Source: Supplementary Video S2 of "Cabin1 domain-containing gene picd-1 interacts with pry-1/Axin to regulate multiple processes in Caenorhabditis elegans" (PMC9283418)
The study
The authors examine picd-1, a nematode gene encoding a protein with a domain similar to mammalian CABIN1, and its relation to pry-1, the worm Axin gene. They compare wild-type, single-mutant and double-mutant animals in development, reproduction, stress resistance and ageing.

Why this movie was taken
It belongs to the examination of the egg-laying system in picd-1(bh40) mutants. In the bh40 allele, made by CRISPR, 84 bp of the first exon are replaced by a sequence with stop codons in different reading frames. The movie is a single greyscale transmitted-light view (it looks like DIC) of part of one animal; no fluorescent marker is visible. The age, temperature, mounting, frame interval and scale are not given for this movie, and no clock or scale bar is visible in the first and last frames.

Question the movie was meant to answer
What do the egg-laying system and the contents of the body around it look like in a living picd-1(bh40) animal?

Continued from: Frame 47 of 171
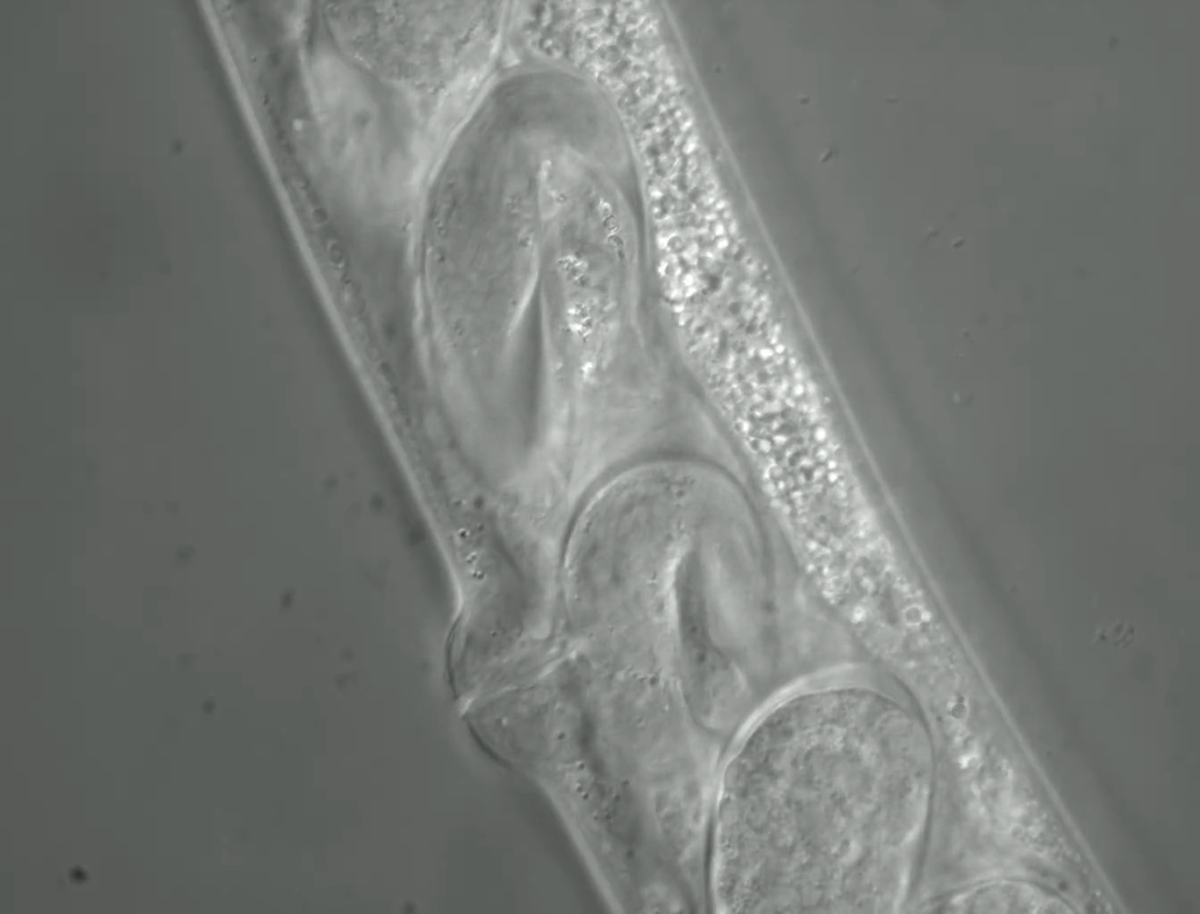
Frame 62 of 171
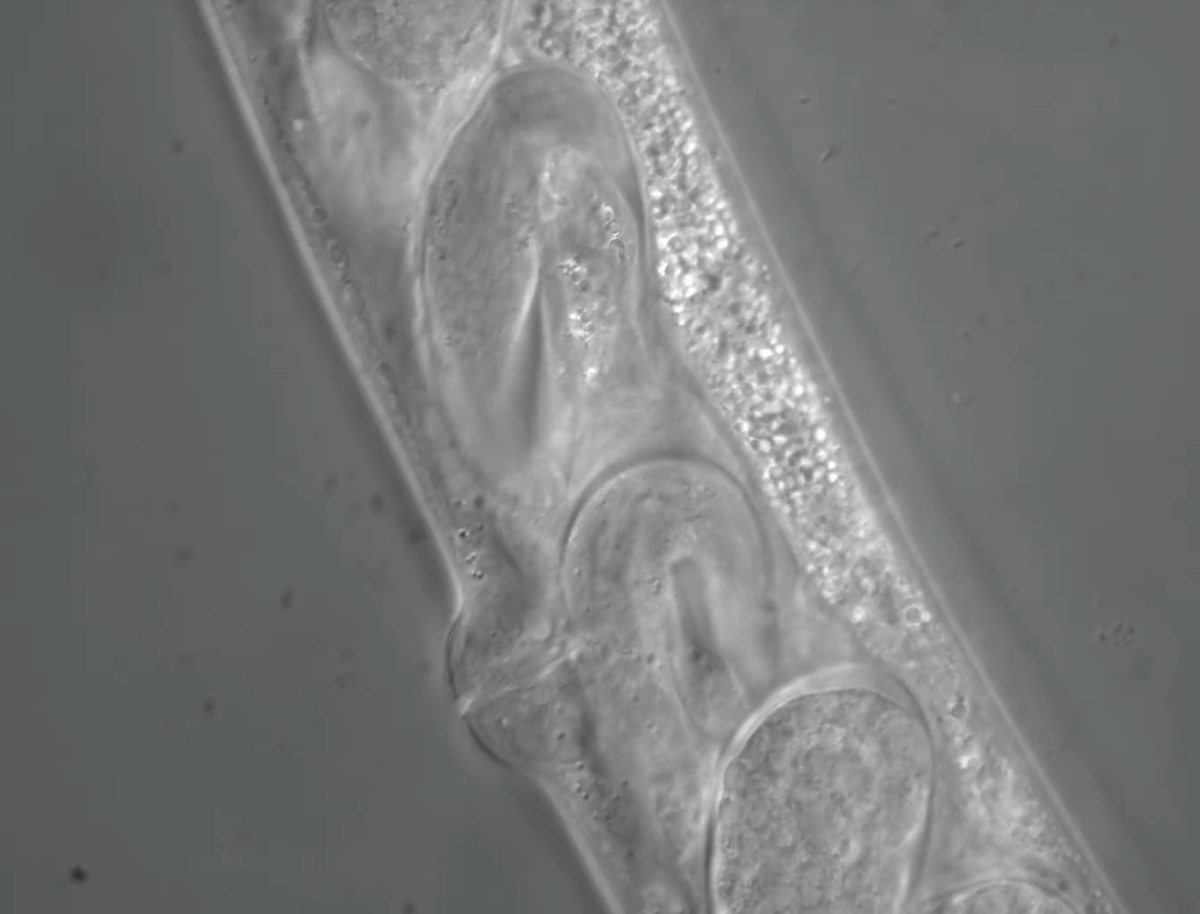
The embryo beside the vulva keeps adjusting its folded body, this time gradually and without the quick shift seen before. The bright, notched edge at its inner bend softens first. The bend then becomes blunt and squared, while the groove between its limbs turns into a narrower, more even trough. The row of granules nearest the vulva loosens as others appear around the bend, all beneath an unmoving eggshell arc. The sharpened notch has therefore partly reversed, which fits small back-and-forth rolling or flexing by opposing body-wall muscles better than steady rotation or growth. The mother's intestinal granules change little, so a depth change is at most a minor contributor.

The larger folded animal's cleft gains a crisper edge and its probable gut granules shift slightly, consistent with a small roll; hatching remains unresolved.

The vulval lips stay protruding and closed and the rounded egg holds its place, so retention continues with no visible laying effort.

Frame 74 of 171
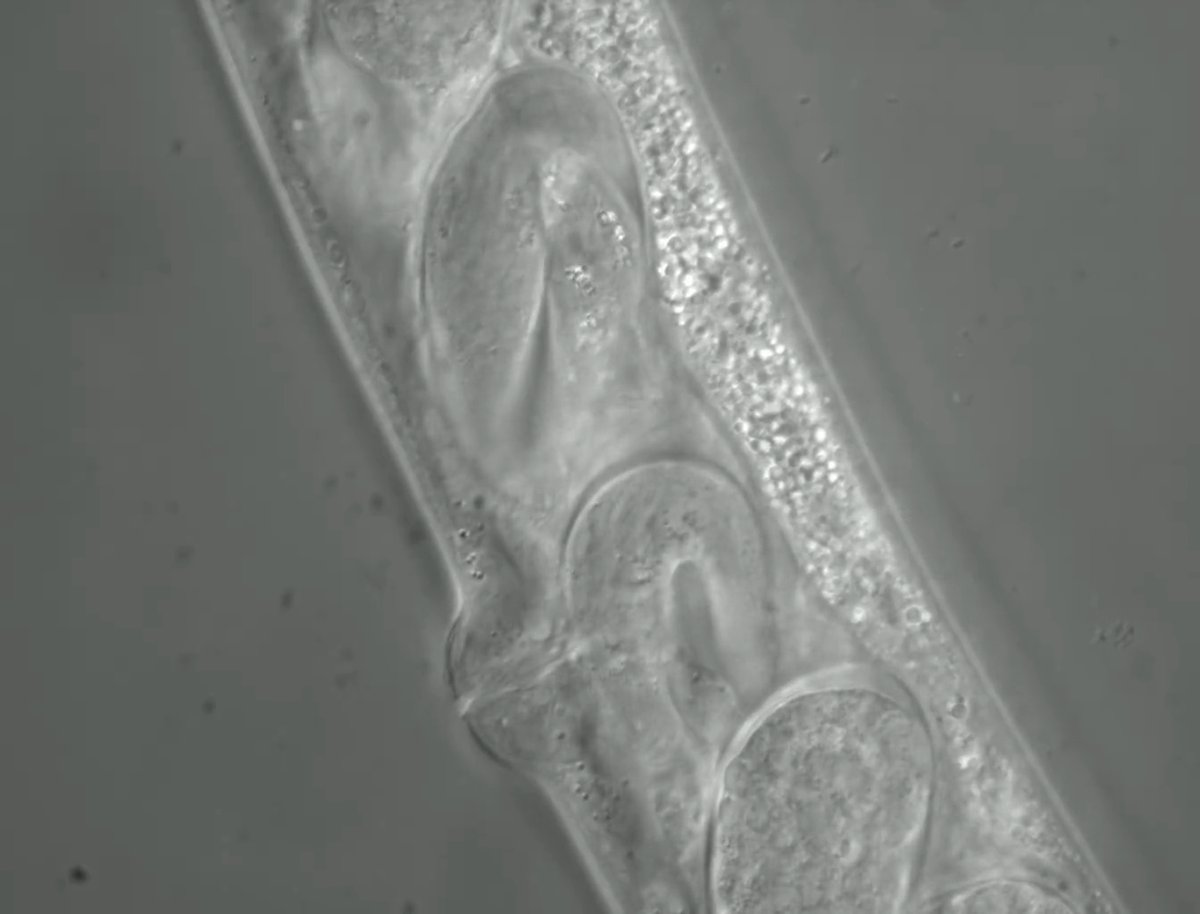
The embryo beside the vulva keeps rolling or flexing inside its shell, bringing different internal tissue into the plane. Granules first gather along the vulva-facing side and then disperse. Later a small oval structure appears next to the inner bend and quickly gives way to a short, striped patch, while granules cluster above the bend and its squared edge rounds off. The oval may be part of the gut or pharynx passing through focus, but one brief view can't identify it. Because the eggshell arc and the mother's intestinal granules hold nearly steady, the embryo's own muscles remain the best explanation.

The larger folded animal also moves, mainly late: its lower gut granules fade, its inner limb's dorsal-facing edge sharpens and the cleft's bright rim softens within an unchanged outer outline. That fits a slight body roll better than gut movement alone, but doesn't settle hatching.

The mother's protruding vulva stays closed, with no visible laying effort.

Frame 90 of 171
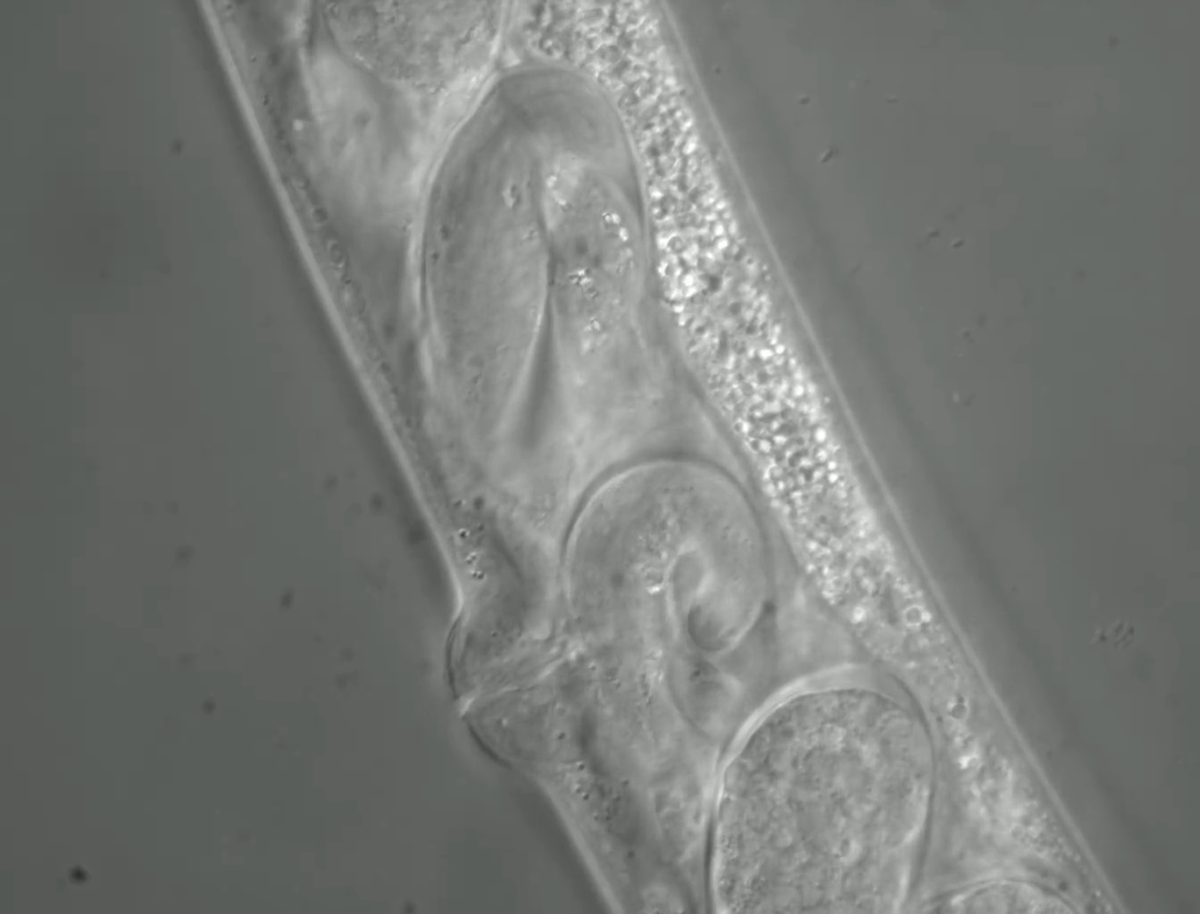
The embryo beside the vulva makes its largest movement so far: one end of its body appears to draw up along the dorsal limb and curl inward. For the first half of the interval that limb runs smoothly past the cleft while granules regroup around the bend. Then a curved edge appears low in the limb, rounds into a blunt tip, and rises until it hooks into the cleft, which narrows to a curved slit. The eggshell arc and the mother's intestinal granules hold steady, so body-wall muscles shortening one side of the embryo are the likely cause. The blunt tip suggests a head, but a foreshortened tail or a bend entering the focal plane could look similar. This goes beyond slight rolling and shows coordinated flexing of a long body.

The larger folded animal changes modestly: granules become clearer in its ventral limb, consistent with a small roll. The mother's vulva stays closed, so even vigorous movement next to it is not accompanied by laying.

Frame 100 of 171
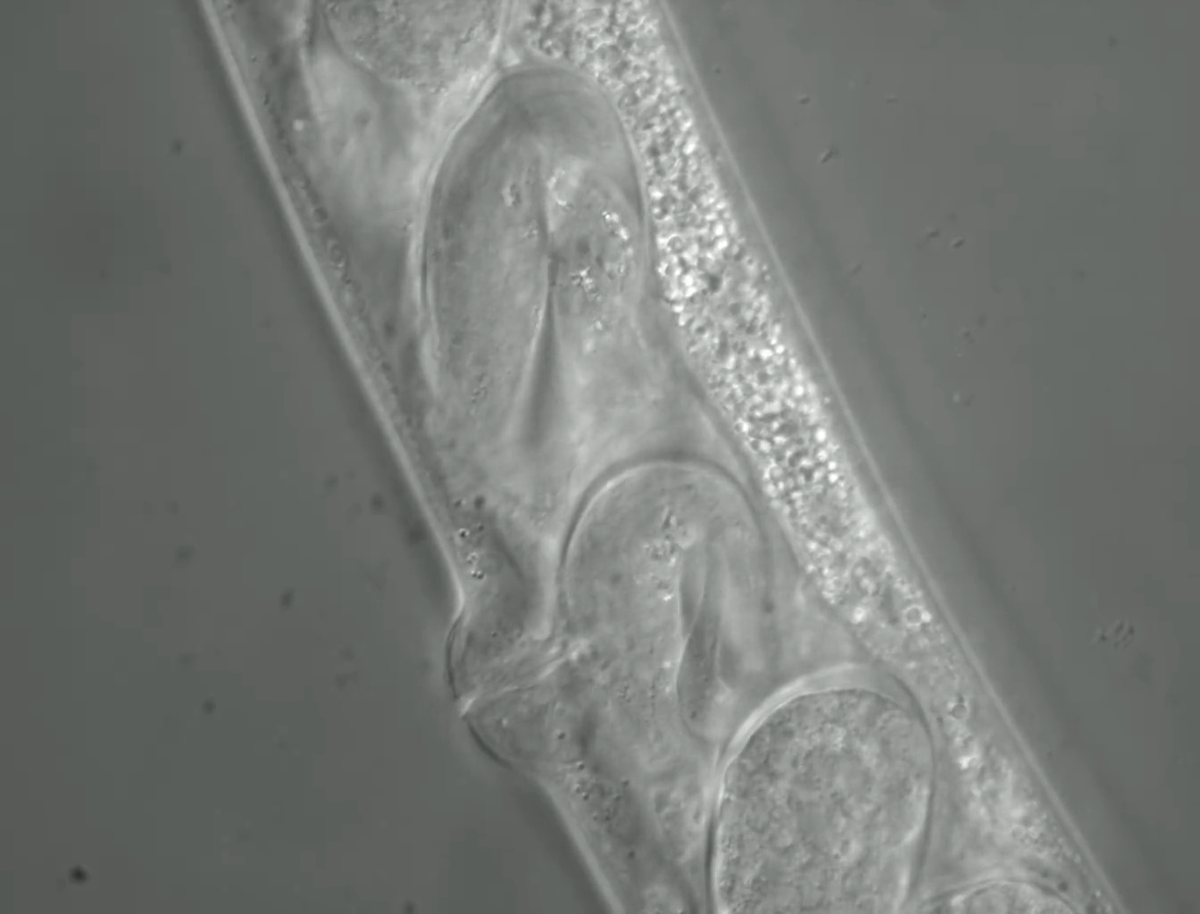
The embryo beside the vulva now straightens, undoing the curl it had just made. Its blunt tip draws in slightly farther during the first few frames, then loosens from the hook and slides quickly back along the dorsal limb toward the rounded egg, by about a quarter of the shell's width. The curved slit opens into a long trough, and the tip comes to rest just short of that egg, fainter but still visible as the limb's rounded end. Finally the trough narrows again as a new body contour moves into it. The mother's intestinal granules hold steady, so this is the embryo's own movement. Curling followed by extension suggests that muscles on opposite sides of the body are alternating, although elastic recoil in the tight shell could help. The tip's smooth travel favours a real body end over a bend crossing the plane, but head or tail remains open.

In the larger folded animal, granules appear low in the ventral limb while its outline holds, consistent with a small roll or gut movement. The mother's vulva stays protruding and closed, so retention continues.

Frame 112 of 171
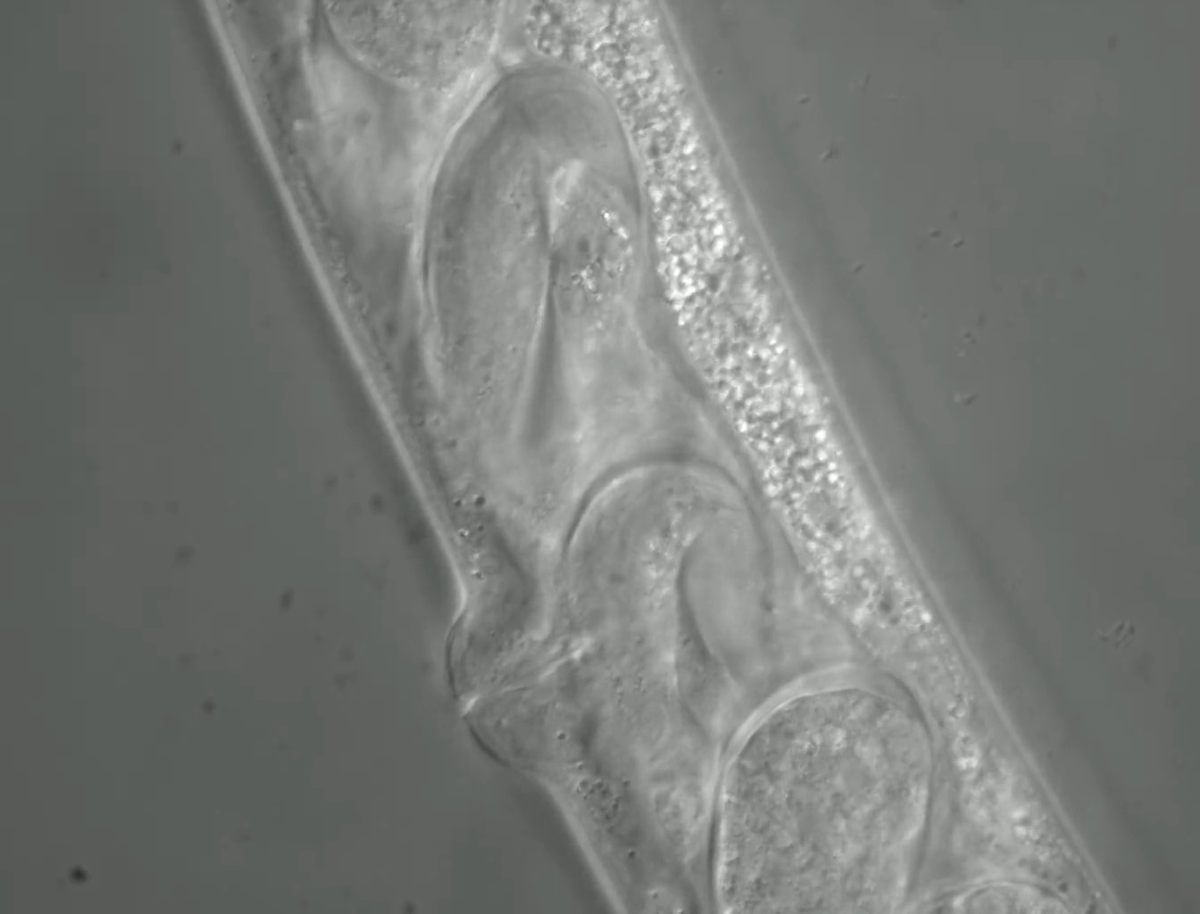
The embryo beside the vulva is refilling the space its straightening had opened, as the dorsal limb swells or slides across the trough toward the vulva-facing limb. It first pauses for a couple of frames with the new contour still lying in the trough. That contour then vanishes in one abrupt step as the dorsal limb's edge jumps across, forming within a few frames a broad, smooth flank that is held with little change. The trough shrinks to a curved seam, with a small pocket left near the rounded egg. Muscles probably roll or press a thicker stretch of body into this plane, so the embryo is repacking within a fixed shell volume rather than growing.

At the very end the inner bend shifts dorsally and a fine crease appears beneath the shell. The mother's intestinal granules and gut edge also change then, so a small depth change or maternal movement may contribute to that last step.

The larger folded animal loses a cluster of granules high in its ventral limb while its outline holds; a slight roll would fit, but so would the late depth change. The vulva remains protruding and closed, and no egg is laid.

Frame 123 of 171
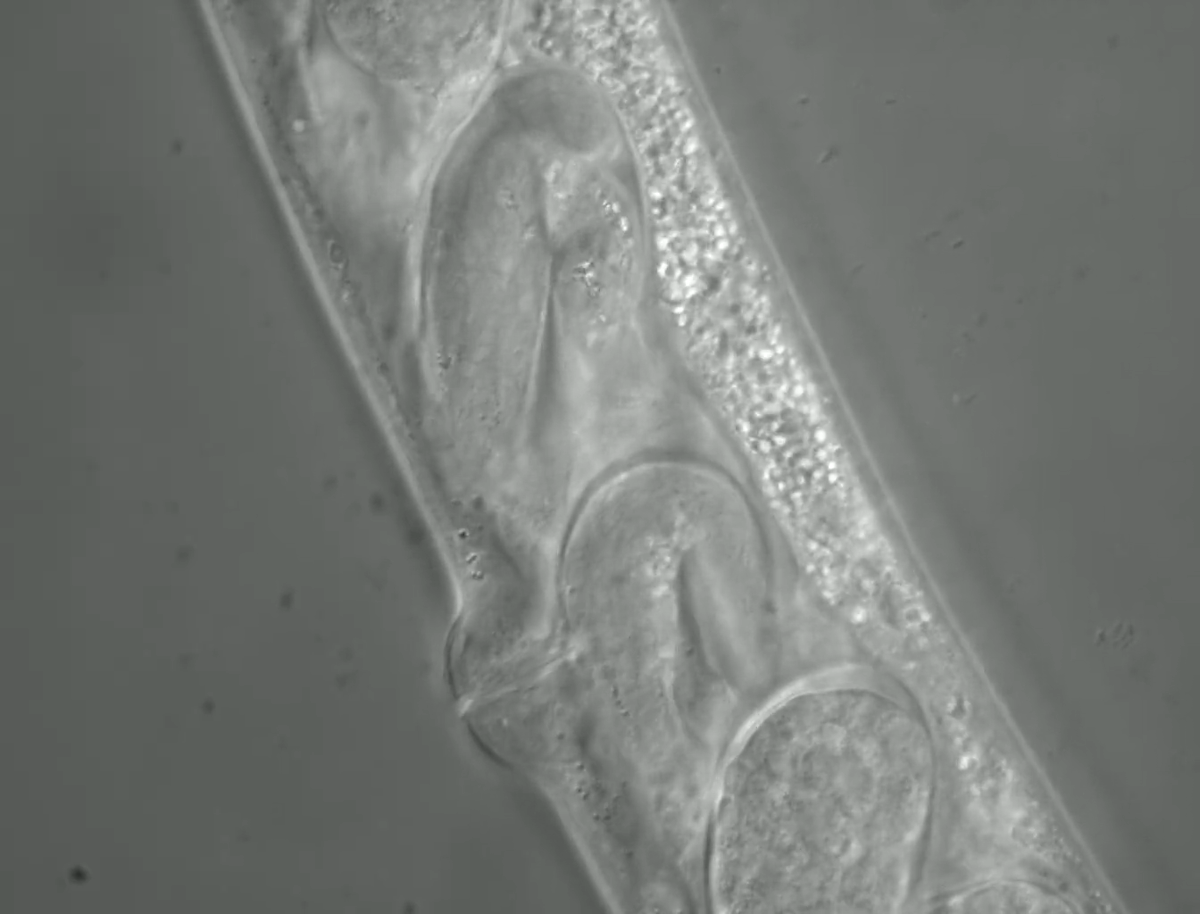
The embryo beside the vulva rests for most of this interval, holding the repacked posture it had just reached. The depth drifts away during the first half and comes back near the end, and when the mother's intestinal granules and the rounded egg again look as they did before, the embryo's broad flank and seam are also little changed. A quiet spell therefore follows the curl and extension. This fits intermittent muscle activity, although too little time is shown to call it a rhythm.

At the very end the seam becomes a straighter, deeper groove. The mother's intestinal granules, her body wall and the other eggs are changing texture over the same few frames, so the moving depth explains it better than a fresh contraction.

In this plane the larger folded animal's cleft is sharper, and a curved boundary separates its granule-bearing dorsal limb from the bend. That could be a tucked body end or just a crease, and hatching stays open. The rounded egg's interior looks like small rounded units, probably cells, with no folded body. The vulva stays protruding and closed, so no egg is laid.

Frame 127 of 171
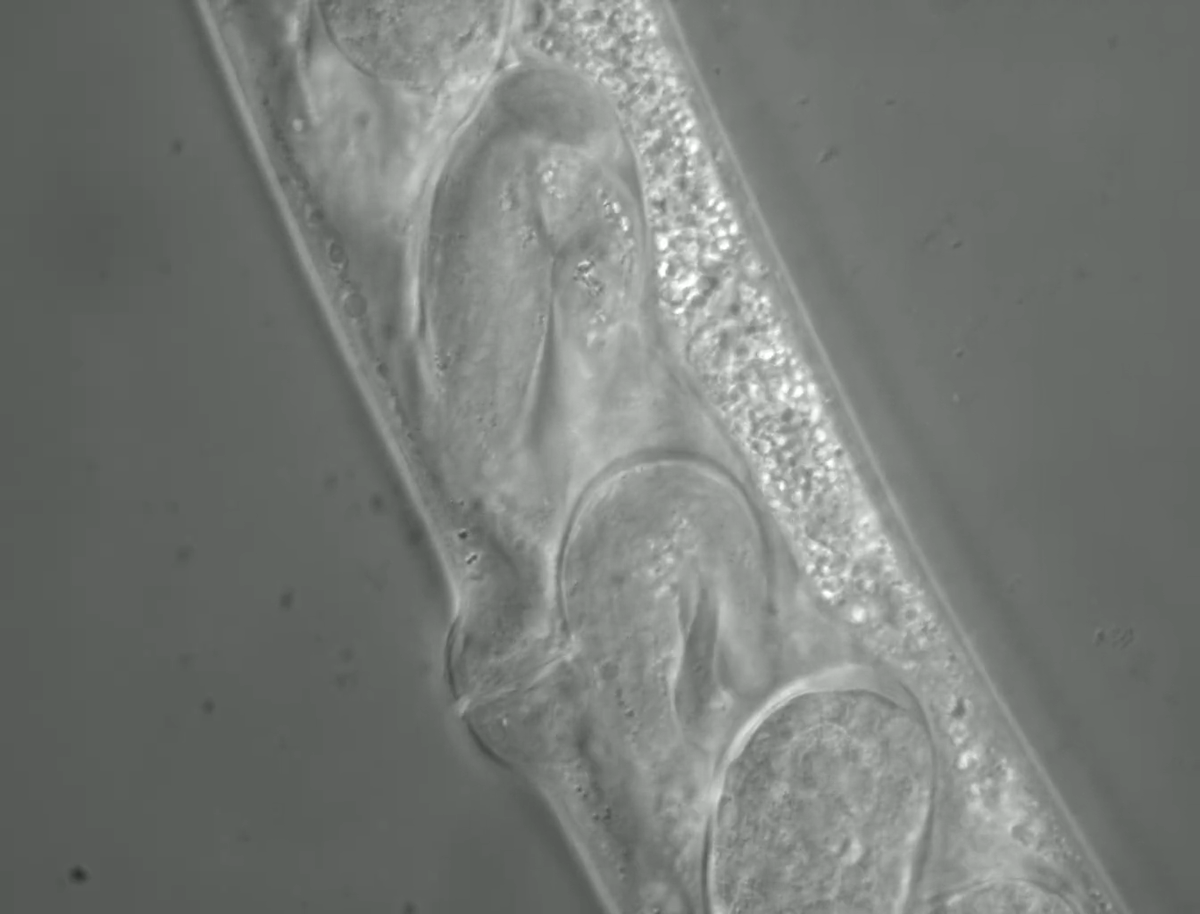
The embryo beside the vulva is probably leaving its quiet spell, with its two limbs separating slightly inside the shell. The groove between them first straightens and opens along its length. Its inner end then broadens and draws back from the bend, leaving a wider, spindle-shaped pocket as the dorsal limb's edge moves away. A small body-wall contraction or roll would do this, but the mother's intestinal granules, her ventral body wall and the other eggs also change texture, so part of the opening may come from a continuing depth change. The evidence for muscle activity is weaker here than during the earlier curl and extension.

The larger folded animal keeps its posture, and the slightly clearer granules near its bend are best credited to the new plane. The rounded egg shows faint curved boundaries inside, fitting many cells but no folded body. The vulva remains protruding and closed, so the mother still makes no visible laying effort.

